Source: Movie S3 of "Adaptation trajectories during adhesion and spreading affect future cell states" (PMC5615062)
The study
The authors seed human mesenchymal stem cells (hMSCs, from Lonza) on polyacrylamide gels coated with collagen or fibrin, or on hydrogels made of collagen or fibrin, follow them for up to 24 h, and compare cell shape, gene expression and later behaviour.

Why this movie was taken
It is the live-imaging example for the collagen hydrogel (rat tail collagen type I, 2 mg/mL, stiffness below 1 kPa); companion movies show the other substrates. Cells are seeded sparsely so that single cells can be followed. Single panel, phase contrast (IncuCyte), no fluorescent marker; the grey background is the gel. The printed clock, read as hours:minutes, runs from 00:00 to 18:52. The methods give one image every 2 min, but many frames in the file seem to be repeats, so new images may come about every 4 min. No scale bar is visible in the frames supplied.

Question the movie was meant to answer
What happens over time to the cells' shape and size, and to the gel around them, on a collagen gel?

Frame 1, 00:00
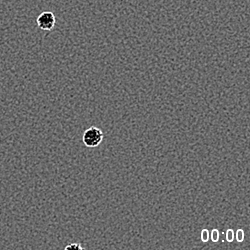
These human mesenchymal stem cells have just landed on a collagen I hydrogel and have not yet spread. Two whole cells, and a third cut off by the field edge, are still compact and nearly spherical, and their bright phase halos show that they stand tall above the gel. The slightly uneven rims, with a tiny nub on the central cell, could be small blebs or first probing protrusions; a single frame cannot tell.

In other work, such cells grip collagen through integrins such as α2β1, push out actin-driven protrusions, and pull back with myosin II through focal adhesions. On stiff surfaces that grip lets them flatten within hours. This gel is below 1 kPa, but it is also a network of fibres that can slide, bundle and align when pulled, so a cell may stiffen its own surroundings and transmit force far beyond its edge.

The movie therefore tests two linked responses: whether the cells spread, elongate or stay round, and whether they remodel the gel. The matrix now has a nearly uniform grain, with no tracts of aligned fibres between the widely separated cells, so it gives a baseline for judging later deformation. Any early change should come mainly from each cell working against the matrix, since none touch.

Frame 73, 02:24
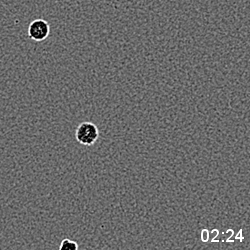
The cells have not spread in almost two and a half hours, yet they are already reeling the collagen in. The gel's fine grain within two to three cell diameters of the central cell slides toward it by about a third of a cell diameter, converging from all sides, while gel far from the cells shows no such convergence. A stiff, rounded cell can thus pull on the matrix before it has any visible protrusion, most likely through small integrin contacts loaded by cortical myosin, though this movie labels neither. Myofibroblasts on collagen gels likewise build far-reaching deformation fields in the first hours after attachment (PMC6478854).

Both whole cells keep tall phase halos and round outlines, widening by only about a tenth; the nub on the central cell is gone.

The upper cell and the central cell come closer by about half a cell diameter, most quickly in the first hour. Since the gel between them moves inward at the same time, they are probably being drawn together through the collagen rather than rolling. Drift of the whole field is separate from this.

The cell at the field edge is livelier: rounded lobes appear and disappear around its rim, which looks like blebbing, driven by cortical pressure.

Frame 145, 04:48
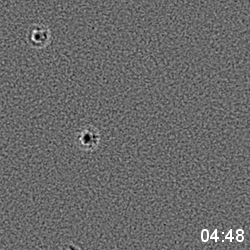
The cells still have not spread after almost five hours, and their pull on the collagen is approaching a balance. The grain around the central cell moves inward by only about another tenth of a cell diameter, most of it before 04:30, and the approach of the two whole cells stops with it. The first rapid contraction has therefore slowed, probably because tightened fibres now resist the cortex as strongly as it pulls. In myofibroblast cultures on collagen, matrix movement is likewise largest in the first 3 to 4 h and then becomes negligible (PMC6478854).

The apparent collapse to small dark cores is a focus change, not shrinkage or death. Focus switches back and forth through the whole interval, and in every sharp view, including 03:04, 03:36, 04:08 and 04:32, both whole cells are dark, round, tall and slightly wider than before. The dark cores cannot be read as nuclei.

The central cell's rim becomes finely scalloped, and the edge cell, seen whole at 03:36 and 04:08, is knobby and almost angular, so both cortices stay active. Neither sends out a long protrusion. Faint radial grain begins to build around the central cell, too weak to call a fibre tract.

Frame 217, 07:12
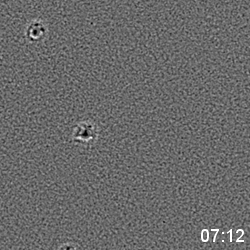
The central cell stays round and makes its first small, lasting contact with the collagen beside it. From about 06:08 a dark speck sits just off its flank; by 06:40 a short neck appears to join it to the rim, and it remains at the same place to 07:12, probably a fine anchored spike. A second small spike appears lower on the same flank. One spike that persists for nearly an hour fits adhesion better than blebbing, although stuck debris could look similar at first.

The body does not lose its symmetry. It looks triangular only in the blurred views, including 07:12, and is a round, finely scalloped disc in the sharp ones just before and after, such as 06:56 and 07:10. The upper cell is round and smooth throughout.

The gel around the central cell has stopped moving inward and, if anything, eases out slightly, without giving back most of the earlier contraction. The spacing of the two whole cells is equally constant. The likely reading is a standing tension between contractile cortex and strained network. The weak radial grain is no stronger than before, and no distinct tract links the cells.

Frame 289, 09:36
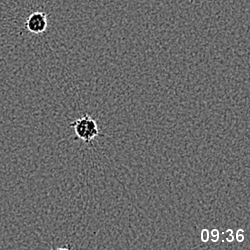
The central cell has begun probing the collagen with thin protrusions while its body stays round. From 08:10 a narrow process grows toward the upper cell, reaching nearly half a cell diameter by 08:18 and largely withdrawing by 08:32. A knobby process grows on the opposite side from 08:14 and lasts until about 09:00, and another narrow one points toward the upper cell again at 08:50. By 09:36 these are gone or much shorter, and short spikes project in several directions.

The spikes are probably actin-driven and test fibres through integrins; those that find no firm anchorage retract. The body has hardly widened, so cortical tension still outweighs spreading.

Faint streaks fan out from the central cell, most clearly on the side away from the upper cell. Radial grain has been building gradually for hours, so they are unlikely to be only an effect of the steadier focus after 08:30. Gel is no longer being drawn inward overall. The third cell's near edge recedes from the central cell by roughly a third of a diameter, which would stretch the fibres between them and may strengthen this fan.

The upper cell remains nearly spherical, with only tiny specks at its rim, so the two cells are not responding in step.

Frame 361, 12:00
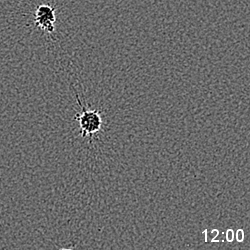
The mechanical link between the two cells is becoming a visible tract of aligned collagen, and each cell now extends along it. They have probably pulled on each other through the gel since the first hours; what is new is fibre direction. Faint streaks run into the gap from both cells by about 10:00, and by 11:12 to 11:36 they form a loose tract that nearly spans it. Streaks on the central cell's far side also persist across many sharp frames, so focus does not explain them.

The central cell first grows a knobby cluster facing its neighbour (10:48 to 11:12). By 12:00 a thin, straight process almost a cell diameter long lies along the tract. The upper cell has only short spikes until 11:36 and then, from 11:44, pushes a lobe toward the central cell. Alignment thus precedes the long process, which fits contact guidance: tensed fibres are stiffer and probably anchor adhesions better. The brief process that pointed this way at 08:18 came before any visible tract, so initial direction need not depend on it, and soluble cues are not excluded.

Both bodies stay compact, their spacing hardly changes, and the gel shows no further inward movement, so fibres are being aligned at nearly constant tension or by local tugging, without drawing the cells together.

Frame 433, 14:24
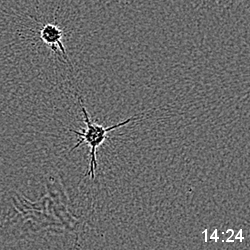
The central cell has switched from brief probing to sustained branching, becoming stellate without spreading its body, and it is pulling its surroundings in again. The process seen at 12:00 shortened to beaded stubs, then regrew along the same tract from 13:36. By 14:24 the cell carries that process, two others about a cell diameter or longer (one split near its tip) and shorter arms. Actin-driven growth is probably now stabilised by collagen anchorage, while myosin keeps the body compact.

The two bodies come closer by about a third of a diameter, nearly all after 13:36, and the collagen of the tract and beside the upper cell moves toward the central cell by a similar amount. This second contraction coincides with the arms' growth, so the arms probably act as ropes. The gel carries the upper cell along with it.

Streaks continue far past the rightward arm, where no neighbour is visible. They become clear as that arm grows, so traction probably aligns fibres there too; guidance need not always come first.

The upper cell loses a branched process pointing away from its neighbour and keeps one along the shared tract.

The wrinkled material nearby moves quickly without disturbing the cells, so it is probably loose debris, not remodelled gel.

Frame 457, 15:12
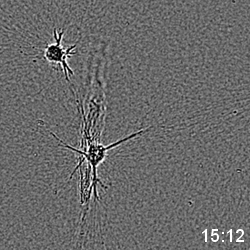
The central cell is lengthening selected arms while its body stays compact, so growth goes into anchored processes rather than a spread sheet. Its rightward arm grows by roughly a third, and a short arm on the opposite side grows about fourfold. The downward arm also lengthens and splays into branches at its tip, probably actin-driven sampling of several fibres.

Collagen streaks run from that arm to the third cell, which has sat beyond the field edge or partly in view since the start and now carries short knobs facing the central cell. The third cell's near side has come closer by more than half a diameter since about 14:06, partly through the knobs themselves, and gel on the central cell's lower flank slides toward the central cell. The fan on this side is therefore a second tract, probably under shared tension.

The upper cell keeps a forked process along the common tract, and from about 14:56 it sprouts branched ones away from it, so fibre alignment is not its only guide. The two bodies draw closer until about 14:40 and then ease apart slightly. The net pull is real but has reached a limit, perhaps because the upper cell's new arms pull back.

The banded strand crossing the central cell is drifting debris and hides part of the tract.

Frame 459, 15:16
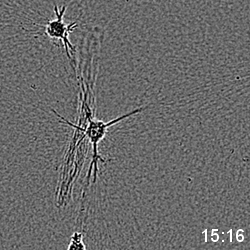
Three cells remain linked through the collagen, and nothing in that arrangement changes measurably over these four minutes. Drift brings more of the third cell into view where the central cell's downward streaks lead. It carries a stack of short, knobby processes on the side facing the central cell, as it has for some time, so both ends of this second tract bear protrusions. That strengthens the idea of shared tension along it, although the third cell's far side is hidden and may be branched too.

The central cell's arms hold their lengths, within what focus could explain. The tips of its downward arm look narrower and more parallel, but the debris was crossing them just before, so a real rearrangement is not secure. Toward the upper cell, the debris uncovers the thick base of the process that already runs along the shared tract, and the upper cell keeps its forked process there and its branches on the other side.

The two bodies' spacing is unchanged, so pull on the opposing ends is balanced for now. The debris swings past without bending the arms, which suggests it is not anchored to them.

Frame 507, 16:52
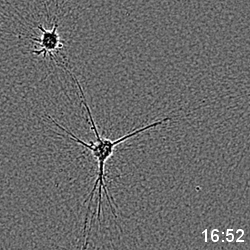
The upper cell loses its anchorage on the shared tract and is carried away from the central cell, so the link was probably bearing tension. The separation begins before the break: from about 15:36 the bodies ease apart while two nearly straight strands still join them. The upper cell's thick process vanishes between 15:52 and 15:56, and separation continues to about two-thirds of a cell diameter by 16:20. The collagen beside and just beyond the upper cell moves outward with it. A cell hauling itself along by its far-side process should draw that gel toward itself, so recoil of previously stretched matrix fits better, though an unseen neighbour could also pull. Since the movement starts first, the lost grip may be its result as much as its cause.

The upper cell then rounds up, trading long processes for short spikes, and shifts sideways by nearly half a diameter, with spacing unchanged. Beaded remnants mark the old link, perhaps membrane retraction fibres; the strand bows by 16:52, from slack or this shift.

The central cell lengthens its rightward and opposite arms by roughly half, a short side arm disappears, and its downward arm splays into a longer fan. The third cell becomes tear-shaped at 16:04 to 16:10, with a thick process up the second tract, then withdraws it by about 16:42.

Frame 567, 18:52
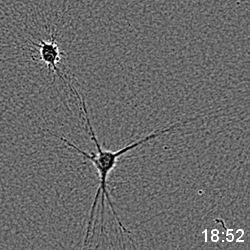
The upper cell again extends along the tract it lost, which suggests the aligned collagen outlasts the adhesion and may still guide protrusion. It sends a short process toward the central cell at 17:12 to 17:32, loses it by 17:52, then grows a forked tuft there at 18:32 that becomes one tapered process by 18:52. The bodies' spacing stays constant, so neither further recoil nor net approach follows, and the upper cell's sideways shift slows and ends by about 17:30. The connecting strand remains mostly bowed and beaded, consistent with low tension.

The central cell keeps its three-way pull but rebalances it. Its rightward arm extends modestly into streaks that now fan broadly to the field edge, and its downward fan persists, while the opposite arm appears to shorten by about a third, mainly after 18:32. Weakened anchorage is a likely cause, though its fine tip may have left focus. The third cell, when in view, is rounded again with knobs facing the second tract.

After almost 19 hours, then, both bodies remain compact: reach on this soft gel comes from long processes and reorganised fibres. Because the gel has visibly been drawn toward the cells, traction is the best explanation for that alignment.

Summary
Human mesenchymal stem cells on this soft collagen gel pull the matrix in before they change shape, then gain reach through thin processes and aligned fibres while their bodies stay compact. In other work, integrins grip the fibres, actin extends protrusions and myosin II pulls; the movie shows only the resulting shapes and the motion of the gel's grain. In the first two and a half hours the grain around the round central cell slides inward by about a third of a cell diameter, and the two whole cells come closer by about half a diameter. This flow has nearly stopped by 04:30. A small lasting spike appears from 06:08, longer short-lived processes from 08:10, and streaks in the gel grow clearer. From 10:00 to 12:00 a tract forms between the two cells, with a long process along it by 12:00. From 13:36 the central cell becomes stellate and gel and upper cell are drawn in again; by 15:12 a second tract links the third cell. The upper cell begins to move away at about 15:36, loses its thick process by 15:56 and rounds up. By 18:52 it has a process there again. The likely logic is feedback: traction strains and aligns fibres, and aligned fibres stabilise some protrusions.

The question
The movie answers much of it. Shape is clear for the central cell: round to about 08:00, spiky with one long process at 12:00, stellate at 15:16 and 18:52. The upper cell branches by 15:16 but is mostly rounded again at 18:52, so elongation is neither uniform nor irreversible. Body size hardly increases, while the central cell's overall reach grows several-fold; without a scale bar, absolute size is unknown, and the blurred views between 02:48 and 08:30 must not be read as shape changes. The gel is first drawn inward, then held, then drawn in again as arms grow, and its grain goes from uniform at 00:00 to strongly radial streaks at 15:16 and 18:52. Displacement can be followed, but stiffness and force cannot. The companion collagen movie with embedded beads also shows beads converging on a still-rounded cell in the first hours. By contrast, the companion cell on collagen-coated polyacrylamide is flat within about 40 minutes. With so few cells, generality remains untested.

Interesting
First, contraction of the gel precedes spreading, long protrusions and distinct streaks. It then stalls for hours, as in myofibroblast cultures, where matrix movement is largest in the first 3 to 4 h and then becomes negligible (PMC6478854). A rounded cell may therefore prepare its own stiffer surroundings. Confidence is high for the movement and moderate for its cause; blebbistatin from the time of seeding, with embedded beads, would test the need for myosin.

Second, alignment appears before the long process between the two whole cells, whereas along the rightward arm both appear together, and a brief process at 08:18 pointed at the neighbour before any tract was visible. Cells may therefore both follow and create tracts. Confidence is moderate; confocal reflectance with labelled actin would settle the order.

Third, the upper cell starts to separate about 15 minutes before its process is lost, and the collagen beyond it moves outward with it. Stored tension in the gel fits better than hauling by its own far-side arms, but a pulling neighbour outside the field is not excluded. Confidence is moderate; laser cutting the tract while tracking beads would test it.

Fourth, the upper cell sends new processes along the old tract, so collagen may retain a record of earlier pulling. Confidence is low, because this is one cell and the strand may include membrane remnants. Removing the cells and seeding new ones would test whether alignment persists and guides them.

